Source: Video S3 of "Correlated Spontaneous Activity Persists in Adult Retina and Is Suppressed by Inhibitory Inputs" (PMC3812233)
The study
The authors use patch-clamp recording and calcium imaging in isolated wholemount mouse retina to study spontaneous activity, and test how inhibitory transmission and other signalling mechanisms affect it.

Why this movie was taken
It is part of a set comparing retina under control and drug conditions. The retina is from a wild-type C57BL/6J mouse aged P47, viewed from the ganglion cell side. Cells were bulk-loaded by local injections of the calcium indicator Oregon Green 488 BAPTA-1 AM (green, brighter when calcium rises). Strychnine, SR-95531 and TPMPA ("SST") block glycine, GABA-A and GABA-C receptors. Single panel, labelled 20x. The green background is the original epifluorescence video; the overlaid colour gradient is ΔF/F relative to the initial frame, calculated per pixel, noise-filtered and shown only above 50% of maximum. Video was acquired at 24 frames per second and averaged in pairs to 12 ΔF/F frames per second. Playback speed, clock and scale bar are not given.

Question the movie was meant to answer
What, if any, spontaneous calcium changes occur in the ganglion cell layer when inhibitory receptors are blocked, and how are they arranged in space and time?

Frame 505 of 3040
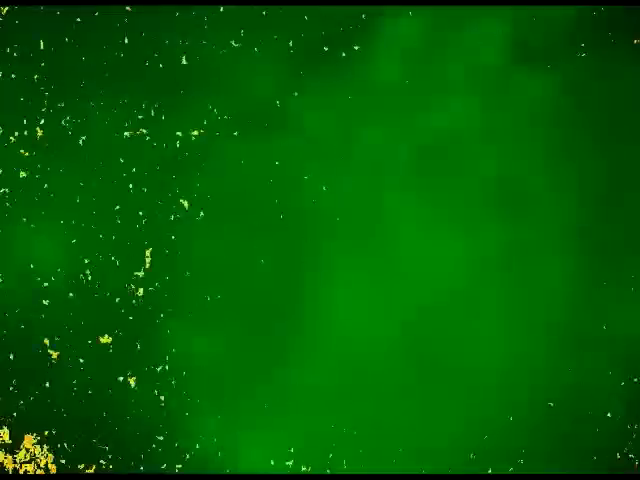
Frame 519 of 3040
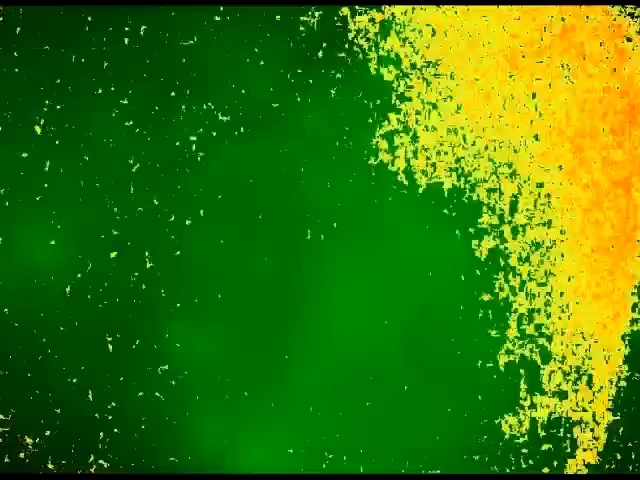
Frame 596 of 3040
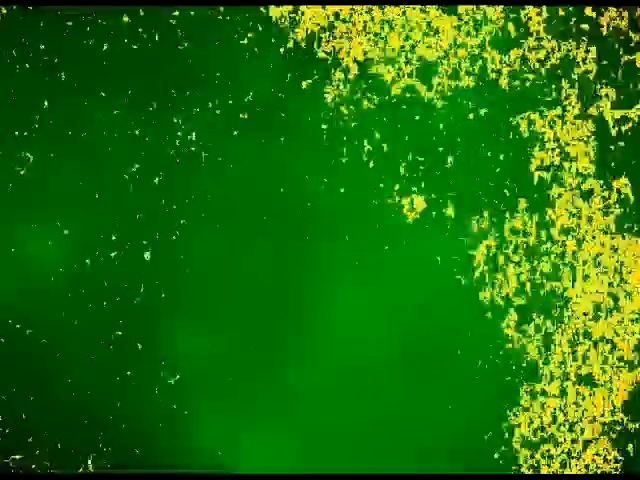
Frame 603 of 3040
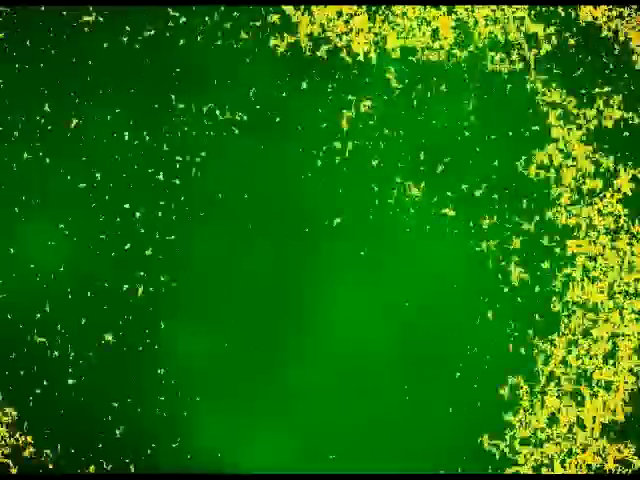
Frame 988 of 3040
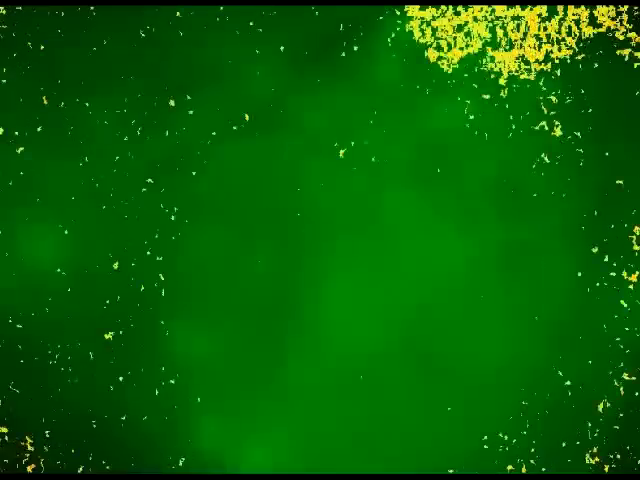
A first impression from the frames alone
The decay pattern is stereotyped: the same holes and persistent band recur across waves with different routes. At 261, 1129 and 1563 the fading sheet opens a hole at nearly the same place near the entry margin and corner, with a diagonal band left below it. At 3039, in a wave that started elsewhere, the same island is again clear and a tongue of signal persists in part of the band's central position, although most of the lower band has cleared. Recurrence after different starts suggests a fixed map of recovery or response amplitude rather than simple first-on, first-off order. Local differences in calcium clearance, ganglion cell density or excitatory drive are possible. So is a fixed map of resting fluorescence, dye or focus that sets where signals cross the cutoff.

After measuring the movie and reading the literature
Retinal waves fade in a partly repeated pattern
In one disinhibited adult mouse retina, the same island cleared before a neighbouring band in five of seven calcium waves, but most of the fade pattern follows how strongly each spot responds above a display cutoff, leaving a small repeated difference of untested cause.

The decisive measurement, decay normalised to each spot's own peak, cannot be made in this movie because everything below half the display maximum is hidden. What can be tested gives a mixed answer. When inhibition is blocked in this adult retina, broad calcium waves sweep in and fade. The first reader saw the same hole and band in several fades and proposed a fixed map of recovery or response amplitude. The amplitude half does most of the work.

With masks taken from the first wave alone, the upper-right island cleared before the diagonal band in five of seven waves (W1, W3, W4 weakly, W5, W7), including one the reader did not list (frame 2179: 4% of island, 97% of band still lit). It failed in W2, where the band went first, and in W6, where a wedge overlapping the island was last lit [16, 25, 26]. Maps of absolute clearing time repeat poorly (rho -0.53 to 0.68) [14].

The routes are less different than they look: the island lit before the band in seven of seven waves [16]. Entry order is broken clearly only in W7, where the flank lit before the island and outlasted it, but the flank has the higher peak.

Peak response is strikingly similar from wave to wave (rho 0.64-0.99) [14]. Because of the cutoff, a stronger spot stays visible longer. Peak alone explains 41-86% of spatial variance in visible duration; with entry time and resting fluorescence, 68-88%; resting fluorescence alone, 1-42% [20]. This accounts for the early-clearing centre and lasting flank. What sets the peak map is untested.

A small remainder does not fit amplitude. At matched peak the island is visible 12-27 frames less in five waves, and no less in W2 and W6 [20]. Residual duration correlates positively in all 21 wave pairs, but only 16 lie in the top 5% of spatially shifted controls [20], and the shared map explains just 1-9% of duration variance [26]. Part may be continued activity beside the band, seen as a double hump in W3 and a long-lit upper left in W5 [12, 25].

A different field under TTX, on the full colour scale, allows half-widths. Its three waves share a duration map (rho 0.54-0.74; 0.39-0.50 after correction) [32], but all enter from one side. Its slowest patch is the low-noise, presumably dye-rich disc [21], as indicator buffering would predict; this does not transfer clearly to the main movie.

The paper's Fig. 3B shows one such fade with its hole on the full scale [13]; the passages read do not compare fades across waves [7, 37, 38]. The nearest paper opened reports fixed wave initiation in zebrafish [33]. This is a modest, mostly ordinary result from one field. Unthresholded raw video with dye concentration measured would settle it.

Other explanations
Rivals can act together, so the figures do not add to 100%.

1. Fixed local calcium handling or excitatory drive (about 15-20% as a real contributor to the residual). For: equal-peak island and band differ in 5 of 7 waves; fall shorter in island in 6 of 7. Against: no difference at matched peak in W2 and W6; fall differences mostly under the sampling step; shared map only 1-9% of variance. Untested: no tissue staining or drive measurement.

2. Dye load slowing decay (about 25%). For: in S5 the low-noise disc, presumed dye-rich, falls more slowly in 3 of 3 waves (80-to-50% fall 12.1/13.1/11.5 vs 9.8/10.7/9.0 frames) [21], and its residual drops from 4.0/4.2/3.3 to 0.2/2.2/2.1 frames with the noise proxy added [32]. Against in S3: fall vs resting fluorescence is only -0.09 to 0.37, and island and band differ little in brightness (101.7 vs 105.7) [14, 16]. Dye concentration was never measured; brightness includes vignetting.

3. Continued or second activity on the band side (about 40%). For: W3 band has a double hump [12]; W5 upper left stays lit long [25]; band plateau exceeds island's in W5 (56.5 vs 46.1) and W7 (52.8 vs 46.9) [16]. Against: plateaus nearly equal in W1-W3 (44.7/46.5, 36.0/36.8, 57.2/58.0), reversed in W6 (37.9/33.1).

4. First-on, first-off. For: island lights before band 7 of 7; onset adds to R2. Against: W7 flank vs island, and band clears before island in W2; residual remains after onset is removed.

5. Resting fluorescence alone. Against: R2 0.01-0.42 [20].

6. Splice, drift or bleaching. Against: baseline falls about 5% [12]; no duplicates at the sampled spacing [1]; landmarks steady by eye, not measured.

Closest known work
Nearest opened: PMC5025778 (in part [33]): glutamatergic waves in larval zebrafish start at a stereotyped retinal region, also with inhibition blocked. Same: fixed regional bias across waves. Differs: initiation, not fading; larval, in vivo. Left as new: only that a duration map partly repeats across waves in one adult mouse field (and in a second under TTX), with cause unknown.
PMC3812233 (source, opened [7, 37, 38]): the same waves; timing, velocity and one mapped wave; no cross-wave map found.
PMC2098868 (in part [27]): model of developmental waves with non-repeating borders set by activity-dependent refractoriness. Differs: variable, not fixed; a model.
PMC4285738 (in part [28]): OGB-1 transients, slow dye dissociation and the buffering idea. Differs: frog nerve terminal.
PMC4861735 (in part [36]): review; passages read say nothing of fade maps.
PMC2034355 (not opened): calcium decay and buffer capacity in spines.

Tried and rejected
True half-decay in S3: not measurable under the 50% cutoff; the 95-to-83.5% fall time used instead is biased by peak (rho -0.41 to -0.72) [14]. Raw green below cutoff: unreliable because of compression and unknown display gamma, so used for no claim [12]. Duplicate check: none, but only every 6th frame available [1]. First residual script failed on an import and was rerun [16, 20]. The shift-null is imperfect for smooth maps with irregular outlines, so its ranks are descriptive. W4 and W7 are truncated, which removes the longest-lit blocks from their duration maps. S5 half-width may be biased by rectified noise and red saturation; the noise proxy reduced but did not remove the repeat [32]. S6 not mapped. Correction on rechecking: 16 of 21 residual pairs are in the top 5% of shifted controls.

